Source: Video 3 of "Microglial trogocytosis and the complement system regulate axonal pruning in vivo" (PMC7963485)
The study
The authors use in vivo two-photon imaging in living albino Xenopus laevis tadpoles to study how microglia interact with retinal ganglion cell (RGC) axons in the developing optic tectum, where these axons arborize and synapse in the neuropil, next to a cell body layer.

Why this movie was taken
It is part of the basic description of microglia in this tissue, with no depletion or complement manipulation described. Microglia are labelled with Alexa 594-conjugated IB4-isolectin (red in the matching figure); RGC axons innervating the neuropil are bulk-labelled with the pH-stable green fluorescent protein pHtdGFP (green). Real-time imaging used immobilized stage 46-48 tadpoles, with z-stacks at 1 µm steps every 6 min. The caption lists parts A, B and C, shown one after another behind title cards; the last usable frame is the fading part B card, so how much of B and C can be seen is unsure. Timestamps are HH:MM. Scale not stated.

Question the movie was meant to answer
Where are microglia relative to the tectal neuropil and cell body layer, and what do their cell bodies and processes do over time?

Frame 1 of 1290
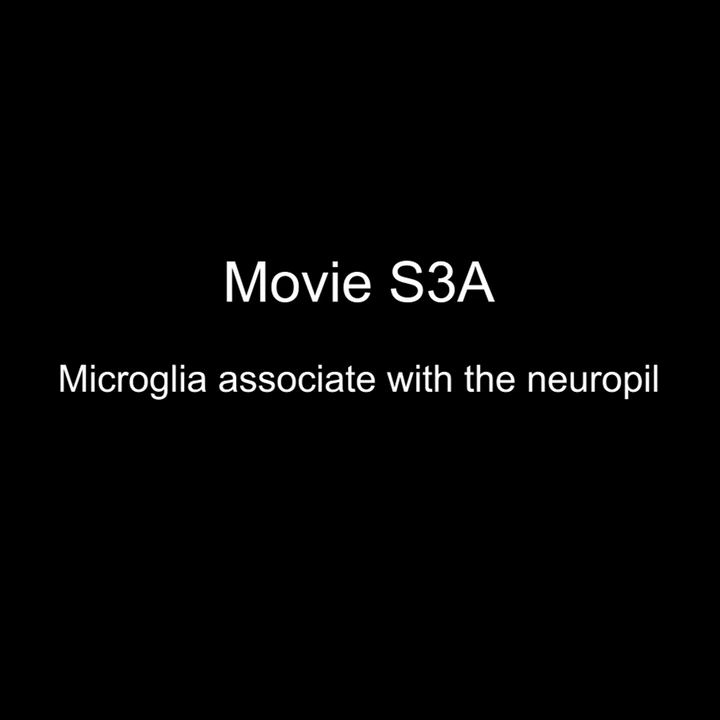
The system is the optic tectum of a living stage 46-48 tadpole, where retinal ganglion cell axons arrive from the eye, branch and synapse onto tectal neurons. Those neurons keep their somata in a packed cell body layer and send dendrites into the adjoining neuropil, so synapses concentrate there. At this age, RGC arbors are known to remodel continuously, adding and retracting branches over minutes to hours.

Microglia, the brain's resident macrophages, share this tissue. In the zebrafish tectum they probe with thin actin filopodia and with thicker branches that also contain microtubules and can engulf dying neurons [PMC9674339]; most tectal microglia there cluster near the neurogenic zone [PMC8501082]. Their somata usually move less than their processes, though microglia in developing brains can be quite mobile.

Here IB4-isolectin, which binds galactose-containing glycans on the microglial surface, marks the microglia, and pHtdGFP fills the RGC axons and so outlines the neuropil. Because this GFP keeps much of its brightness at low pH (pKa about 4.8 [PMC4914982]), axonal material taken up into an acidic compartment could stay visible. Stacks every 6 min can follow soma movement and slower process changes, but will miss the fastest.

No tissue is visible yet: the title card states that microglia associate with the neuropil, a claim the coming frames must support.

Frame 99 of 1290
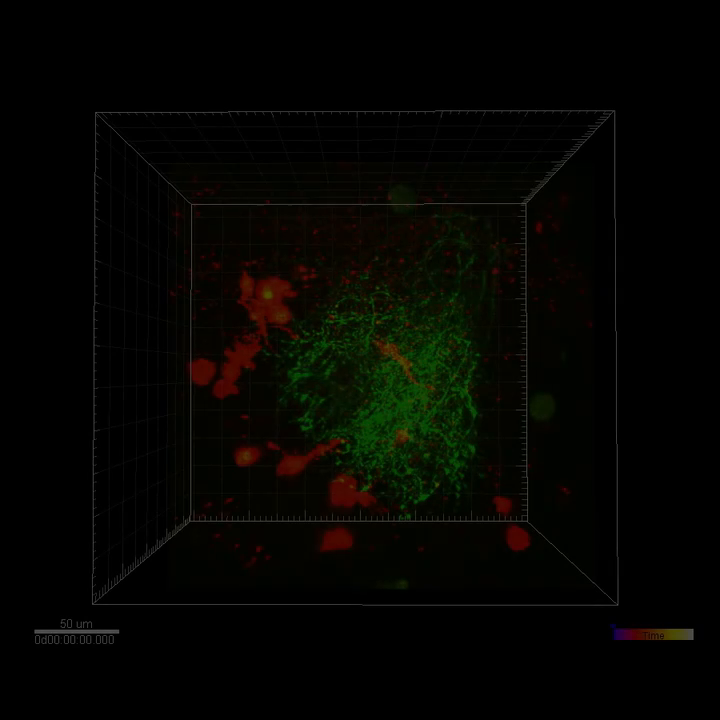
At time zero, most microglia sit around the retinal axon territory instead of filling it evenly. RGC axons labelled with pHtdGFP form a dense mesh of fine, beaded branches; the beads are probably varicosities, where presynaptic sites often lie. Most IB4-labelled somata lie beside this neuropil, probably among the unlabelled tectal cell bodies, and at least two cells point processes at its edge. One elongated microglial profile and a smaller one overlap the arbors, but in this three-dimensional projection they could lie above or below them.

The cells range from branched to rounded, so they may differ in how actively they are probing or migrating, though some round ones could be other IB4-binding cells. A few contain spots with signal in the GFP channel, a hint of engulfed axonal material, although autofluorescence or overlap in depth could also explain it. One time point supports proximity to the neuropil, not yet movement or contact.

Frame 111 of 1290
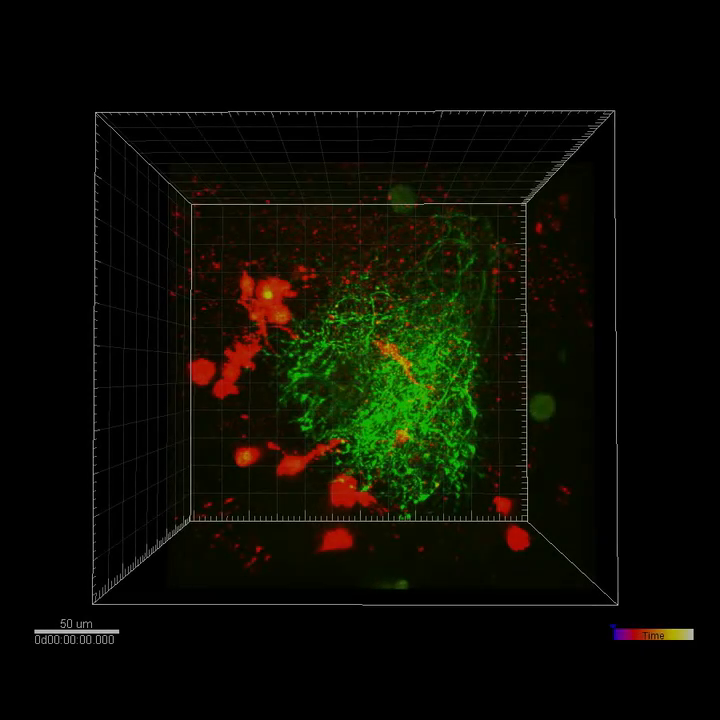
The microglia and retinal axons have not changed: the clock still reads zero, and the stronger signal is only the display fading in, so it reports no rise in IB4 binding or pHtdGFP.

The clearer view sharpens the starting arrangement. One microglial cell beside the neuropil sends a single thick process, roughly 30 µm long, whose tip meets the outermost RGC branches, and the large branched cell or cluster extends thinner processes toward the same border. Such a posture would let a microglial cell sample axons while its soma stays outside, though touching remains unproven in projection.

The compact GFP-channel spot inside the branched cell or cluster is several micrometres wide, large for a single bouton, so if it is engulfed material it is probably a pooled phagosome or lysosome. Faint round bodies away from the arbors also appear in this channel, which keeps autofluorescence a serious alternative. Small IB4-positive specks outside the larger cells could be debris, lectin aggregates or thin process fragments.

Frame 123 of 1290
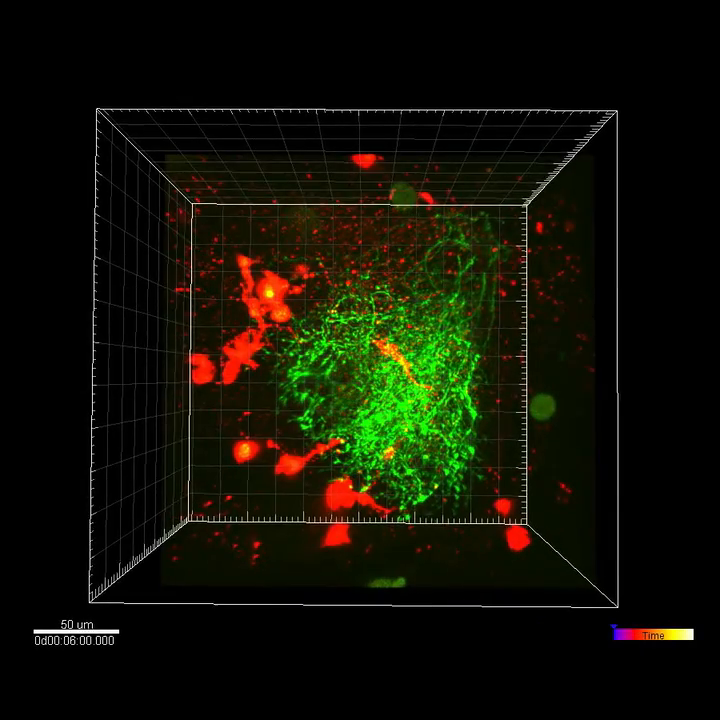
Within the first 6 minutes the microglia reshape while the retinal arbors keep nearly the same layout, so most of this change belongs to the microglia and not to tissue drift. One cell at the neuropil border extends a thin process about 10 µm further along the outer RGC branches. That is roughly 2 µm/min net, below the 6 to 12 µm/min measured for microglial branches and filopodia in the zebrafish tectum [PMC9674339], so faster advances and pauses between stacks are probably averaged out. The branched cell or cluster lengthens a process away from the neuropil, while its fine extensions toward the arbors thin or withdraw. Probing therefore goes in several directions at once.

The thick process already touching the border in projection holds its place, as does the elongated profile over the arbors. The smaller profile there becomes more compact and shifts by about 10 µm, perhaps a moving cell or process.

The compact GFP-channel spot stays with its host as the cell reshapes, which favours an internal body without showing that it is axonal. Two IB4-positive bodies newly seen at the periphery may have migrated into the imaged volume.

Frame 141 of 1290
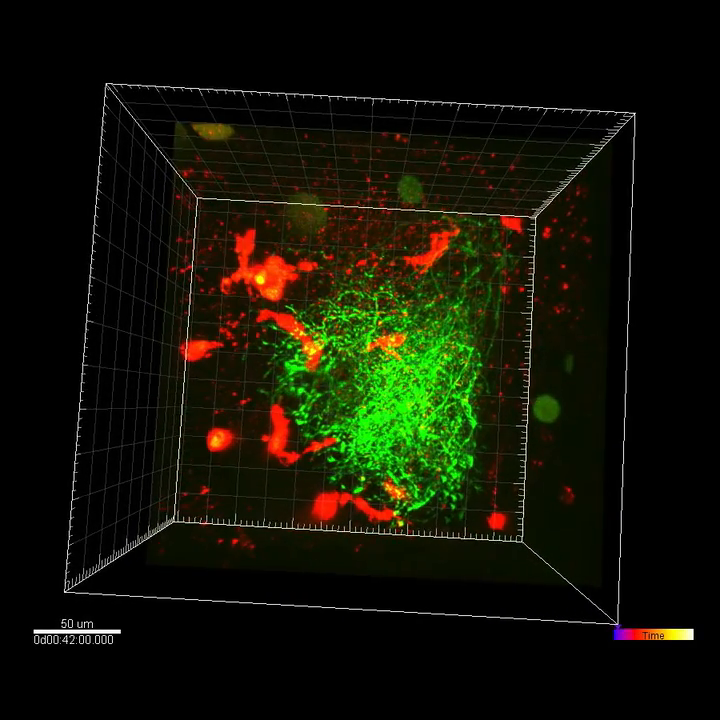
Microglia now move whole cells as well as processes, while the RGC arbors keep their overall layout. The ragged cell beside the neuropil first sends a thin process to the outer branches by about 12 minutes. Its body then flows in behind that lead, travelling roughly 30 µm by 24 minutes before slowing and settling over the arbors. This lead-then-follow order is what front adhesion followed by rear contraction would produce, though neither is labelled. The mover was already a separate profile next to the branched cluster; it brushes past the cluster at about 18 minutes and is clear of it by 36 to 42 minutes, so the two are different cells. The cluster's cell with the GFP-channel spot stays behind and keeps it, further favouring an internal body.

Another microglial cell keeps its process tip at the neuropil border while its soma stretches into a second arm along the edge, so it can probe anew without giving up its first site. The elongated profile over the arbors draws in its tail, and another cell approaches outlying axons. Mixed-channel spots in the newly arrived cell could mean uptake, but overlap with axons in projection explains them equally well.

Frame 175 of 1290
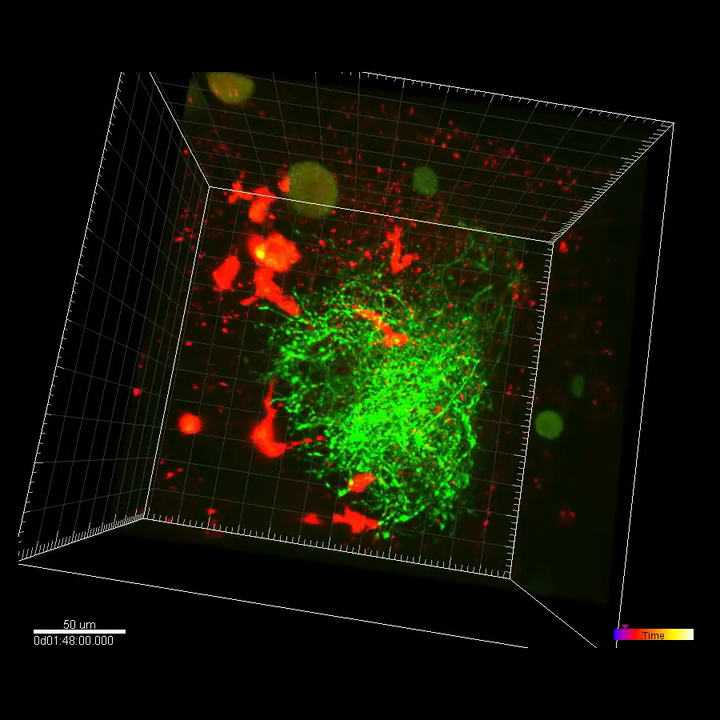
Microglial visits to the retinal arbors prove reversible. The cell that had moved in stretches its rear back toward the rounded neighbour by about 1 hour, then withdraws its front, and by 1:48 only its tip meets the outer branches. Most of its mixed-channel spots fade as it leaves, so they were probably axons overlapping in projection, not engulfed material. The neighbour's compact GFP-channel spot persists throughout.

Another cell lingers for over an hour, then between about 1:24 and 1:48 bends, sends a lobe ahead and moves roughly 35 µm to join this group. It stretches into nearly separate masses before compacting, consistent with protrusion followed by contents squeezing through a thin bridge. At the opposite border, a soma similarly shifts into its own leading process.

Other cells probe without travelling far: one over the arbors extends a tail, withdraws it and sends out another in a new direction, while the border cell thins both arms but keeps its position. The RGC mesh shows no obvious loss where microglia passed.

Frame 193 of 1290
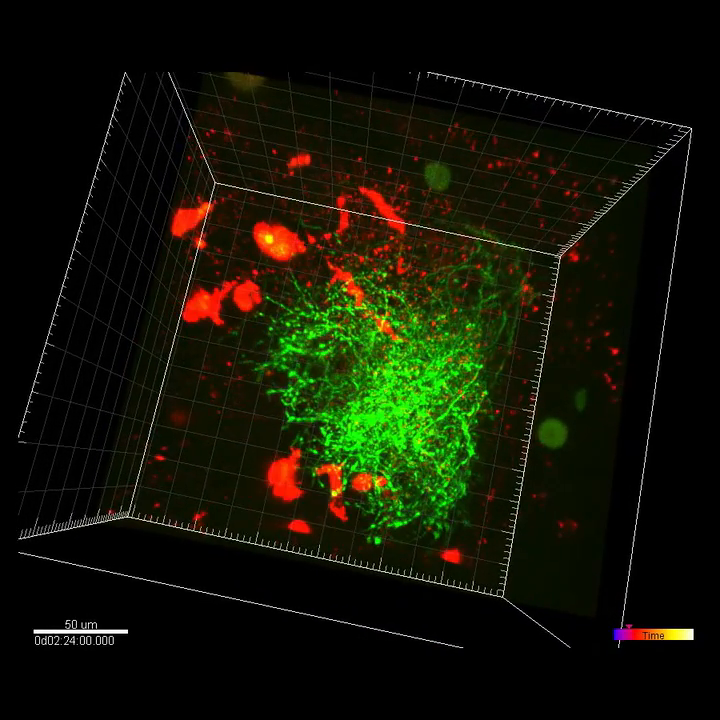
Microglia now patrol along the neuropil border as well as crossing it. The border cell, described earlier as holding its position, gives up that site: between about 1:54 and 2:06 its body stretches into a leading lobe and moves roughly 25 µm along the axon edge, while its old arms disappear. It then rounds up beside other microglia, so even a long-held contact site is temporary.

The cell that left the arbors draws its tip off the outer RGC branches by 2:00 and merges in projection with its neighbour. From there a process reaches back toward the axons and swells into a rounded mass on a thin bridge by 2:18. This could be one cell squeezing forward or two cells separating. The host of the GFP-channel spot retains it, while the cell over the arbors becomes thinner and longer.

A large faint body vanishes and a round IB4-positive cell dims together at 2:06, suggesting a shift in imaged depth, so edge appearances then may not be migration. The RGC mesh keeps its layout.

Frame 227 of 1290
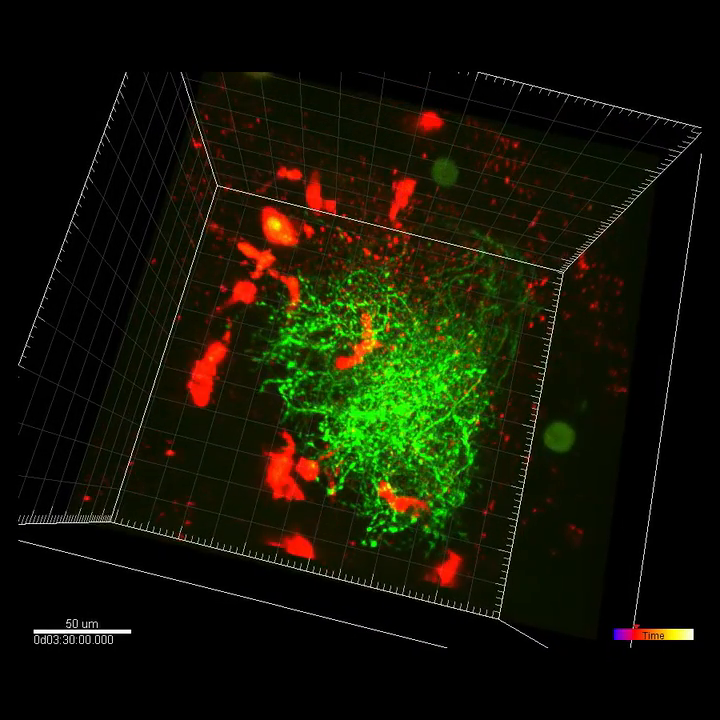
Microglia relocate by the same lead-then-follow cycle, now both along the neuropil border and toward it. The ragged cell sends out a process parallel to the RGC axon edge by 2:48, stretches into linked masses by 3:00, then draws up its rear, moving about 35 µm by 3:30. The rounded mass it leaves behind holds its place, which favours two cells separating over one squeezing forward.

A more distant microglial cell extends a thin lead at 2:48 and stretches to roughly 60 µm by 3:18. It then gathers its rear, and its front overlaps the outer arbors. The narrow, beaded shape probably reflects contents squeezing between packed tectal somata.

The cell over the arbors forks at 2:48, keeps the new branch and curves, so it turns without leaving. At the opposite border, a bent cell shortens and rounds up, leaving a mixed-channel spot at the axon edge; that spot was probably axonal overlap. The internal GFP-channel spot stays with its nearly stationary host, and the RGC mesh keeps its layout.

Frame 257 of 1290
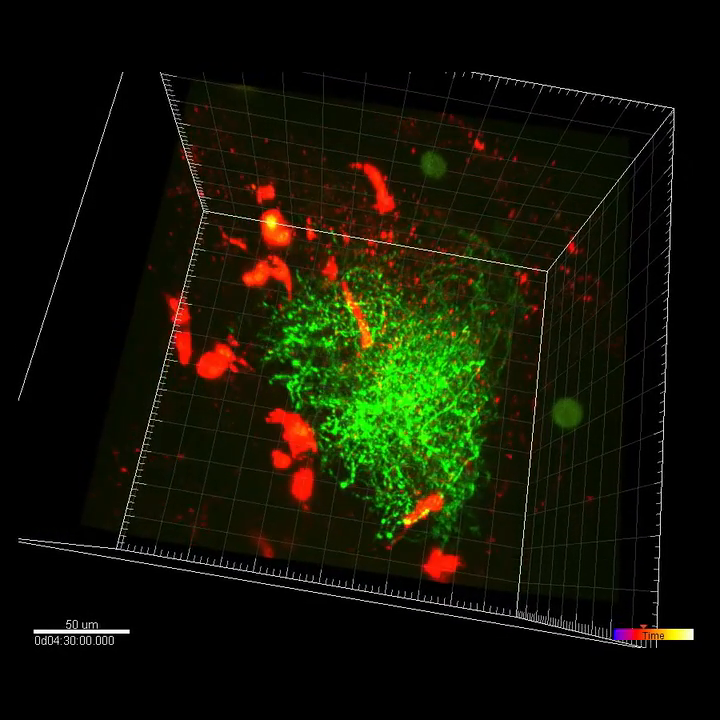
The microglia now choose between competing protrusions. The cell over the RGC arbors holds three arms from 3:42 to 4:00, lengthens one as the others shrink, and by 4:30 is a single rod about 35 µm long. This suggests that actin growth and adhesion win out in one arm while the rest lose support. The cell at the opposite border rounds up, probes into the axons by 3:54, then reverses by 4:24; mixed-channel signal follows its processes, so overlap remains likelier than uptake.

Outside the neuropil, a microglial cell sends a long process along the border by 3:54 but withdraws it by 4:00, so extension need not commit the soma. A more distant cell does commit, stretching at 4:12 and gathering beside it by 4:24. Two clustered microglia separate: one elongates, while the other stays round and sends fine branches toward the axons.

The GFP-channel spot now sits at one pole of its stationary host, consistent with a movable internal compartment. The RGC mesh remains largely unchanged.

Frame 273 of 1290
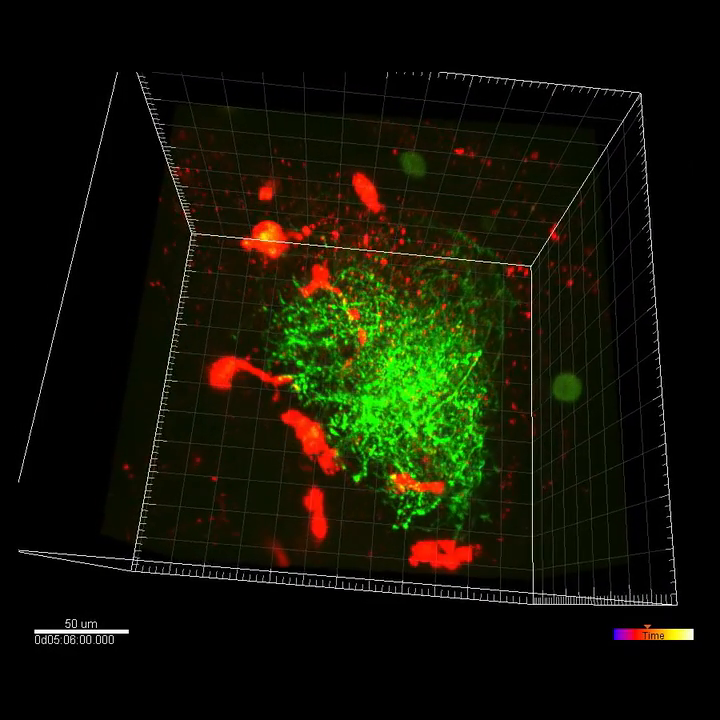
Microglia commit to some probes and abandon others, again along the neuropil border. The round cell with fine branches is joined in projection by an elongated neighbour at 4:36. A side arm grows away from the axons at 4:42 but is lost by 4:54, while one process toward them thickens, reaching the outer RGC branches at about 35 µm by 5:06. One protrusion probably gained the actin and adhesion support the others lost; mixed signal at its tip cannot separate contact from overlap.

At the opposite border, a cell forks into the arbors at 4:42, compacts at 4:54 and re-extends along a new axis, turning within the neuropil. The rod over the arbors thins into beads as the mass behind it enlarges; it may be that cell's process withdrawing, not a separate cell as I implied.

The neighbour beside the GFP-channel spot's host merges with it in projection by 5:00, and the spot becomes less distinct. Overlap, internal movement or the turning view could explain this; fusion is not shown.

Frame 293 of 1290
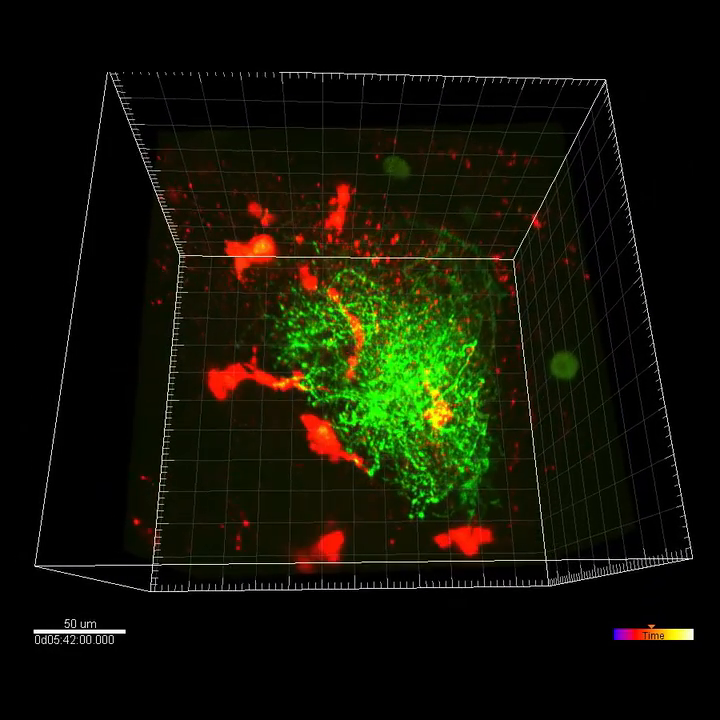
A microglial cell now moves across the densest RGC arbors in projection, by lead-then-follow migration. The cell at the opposite border grows a new process at 5:12, loses its old arm by 5:24, then pulls its body in behind the lead, settling about 35 µm farther in by 5:42. Protrusion followed by rear contraction probably powers this turn. Its signal becomes mixed with pHtdGFP as it reaches the densest axons, so overlap explains it without uptake; whether it lies among, above or below them is not resolved. The mesh shows no obvious gap behind it.

Nearby cells instead sample from outside: one keeps its soma in place while its process tip branches among outer axons, and another tapers toward an outlying branch. A third moves away from the border. The host's GFP-channel spot keeps fading.

The beaded process over the arbors refills into a rod by 5:18 and separates in projection from the mass behind it by 5:24. This weakens my withdrawal reading and again favours two cells, although a thin bridge remains possible.

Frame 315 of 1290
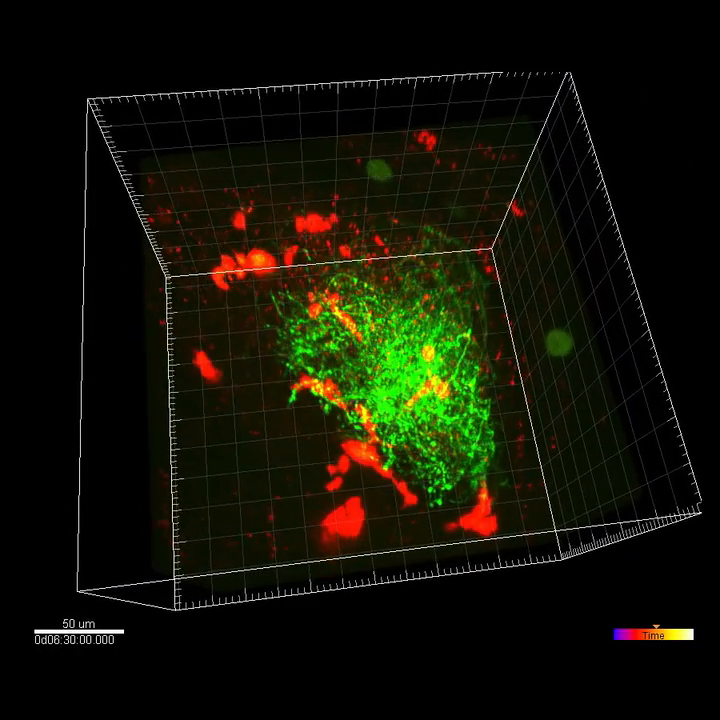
Microglia turn probing into entry of the neuropil's outline: a process that already reached the outer RGC branches now guides its cell inward. At the border, the soma I treated as single resolves by 5:54 into a rounded body that stays outside and a second body attached to the probing process, probably the two neighbours that merged in projection earlier. The front lengthens through the arbors from 6:00 to 6:18, and the rear follows only late, so by 6:30 the whole cell lies over the neuropil edge. Front adhesion probably precedes rear contraction.

The neighbouring cell slides its process tip about 20 µm along the axon edge by 6:06, then shifts its body behind it, with a ragged, lobed rear. Over the densest arbors, another cell divides its bulk between two masses on a thin bridge, then sprouts a new arm by 6:30. The rod withdraws its inner end, compacts, and re-extends.

The host of the GFP-channel spot separates from its neighbour by 6:00, so their earlier merging was probably overlap, but its spot is now faint, with a little over half its earlier peak signal. A smooth body outside the arbors is also dim in this channel, so an optical or depth change is likelier than loss of contents. The RGC mesh shows no obvious loss.

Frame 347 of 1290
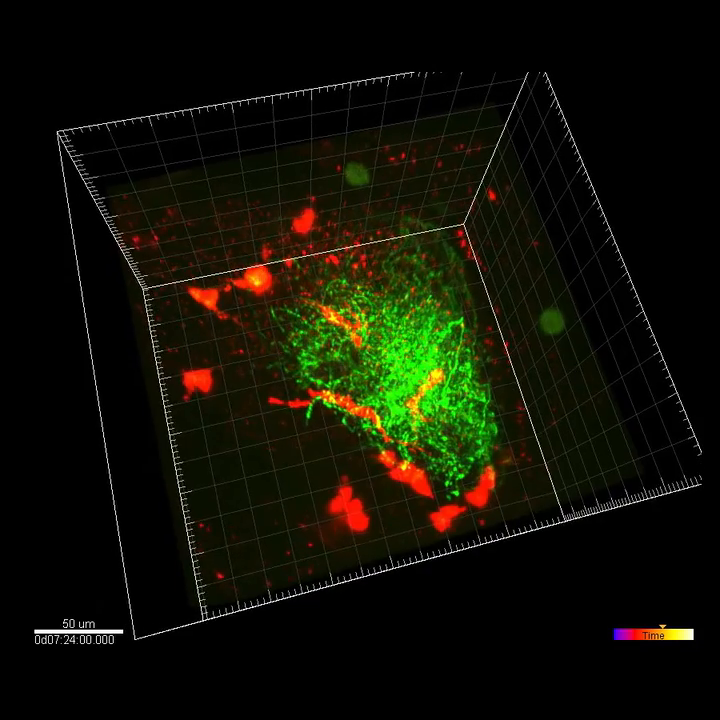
Microglia continue to travel along the neuropil border, and one reaches back out of it. The ragged border cell loses its rear lobes by 6:48, compacts, then settles where its leading process had lain, roughly 20 µm along the axon edge by 7:24. This is the order expected if front adhesion holds while actomyosin contraction draws up the rear.

The cell that had entered the arbor edge keeps its body along the RGC branches but grows a process about 25 µm past the outermost axons by about 7:00 and maintains it, so entry does not end sampling outside.

Over the densest arbors, the two-mass cell loses its rounded mass between 6:48 and 7:00, bends, then straightens into a rod, probably recovering that cytoplasm through its bridge. The rod over the arbors rejoins the neighbouring mass by 7:18, which reopens the one-cell reading. At the opposite border, a cell withdraws its axon-directed process, re-extends and resolves into two bodies, either two cells or a thinly bridged one. The host's GFP-channel spot, faint at 6:30, partly recovers by 7:24, so its contents had not been lost. The RGC layout persists.

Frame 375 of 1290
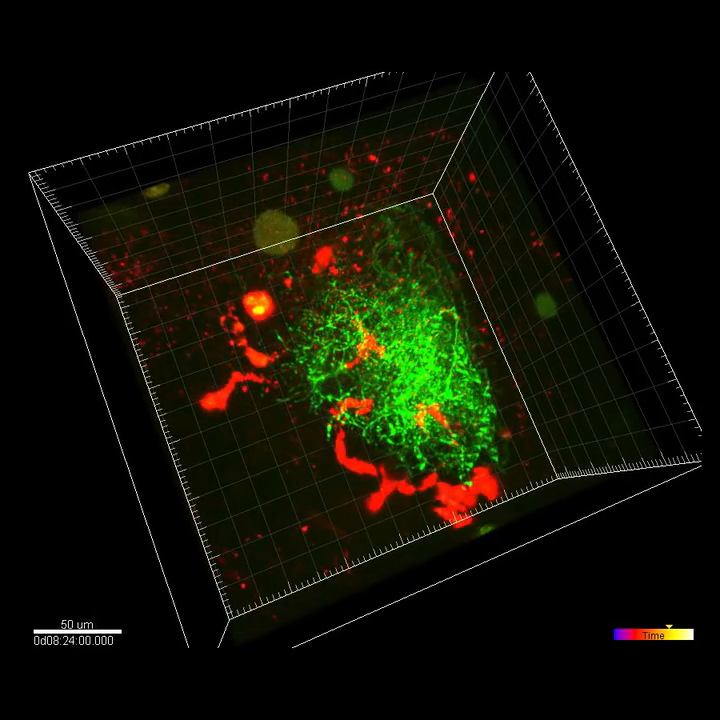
Microglia turn over their contact with the neuropil, as arrivals and a departure overlap in time. A cell outside sends a lead toward the outer RGC branches at 7:36. Its body follows within about 20 minutes, leaving a beaded tail by 8:24, probably as the rear contracts between packed somata. Its neighbour keeps its body outside but extends a roughly 30 µm process toward the same axons.

The arbor-edge cell withdraws the outward process it had held and compacts by 7:54. It then pushes out a lobe at 8:12, and by 8:24 a thick arm, apparently the same cell, curves about 40 µm out of the arbors toward the border cluster as the mass inside shrinks. A cluster cell reaching the other way is possible.

In projection, one cell pulls back from the densest axons, while the cell over the arbors compacts and then grows new arms. The GFP-channel spot's host rounds up. Its spot brightens abruptly between 8:12 and 8:18, in the same stack that brings large faint bodies into view, so a shift in imaged depth explains this better than sudden uptake. The RGC layout persists.

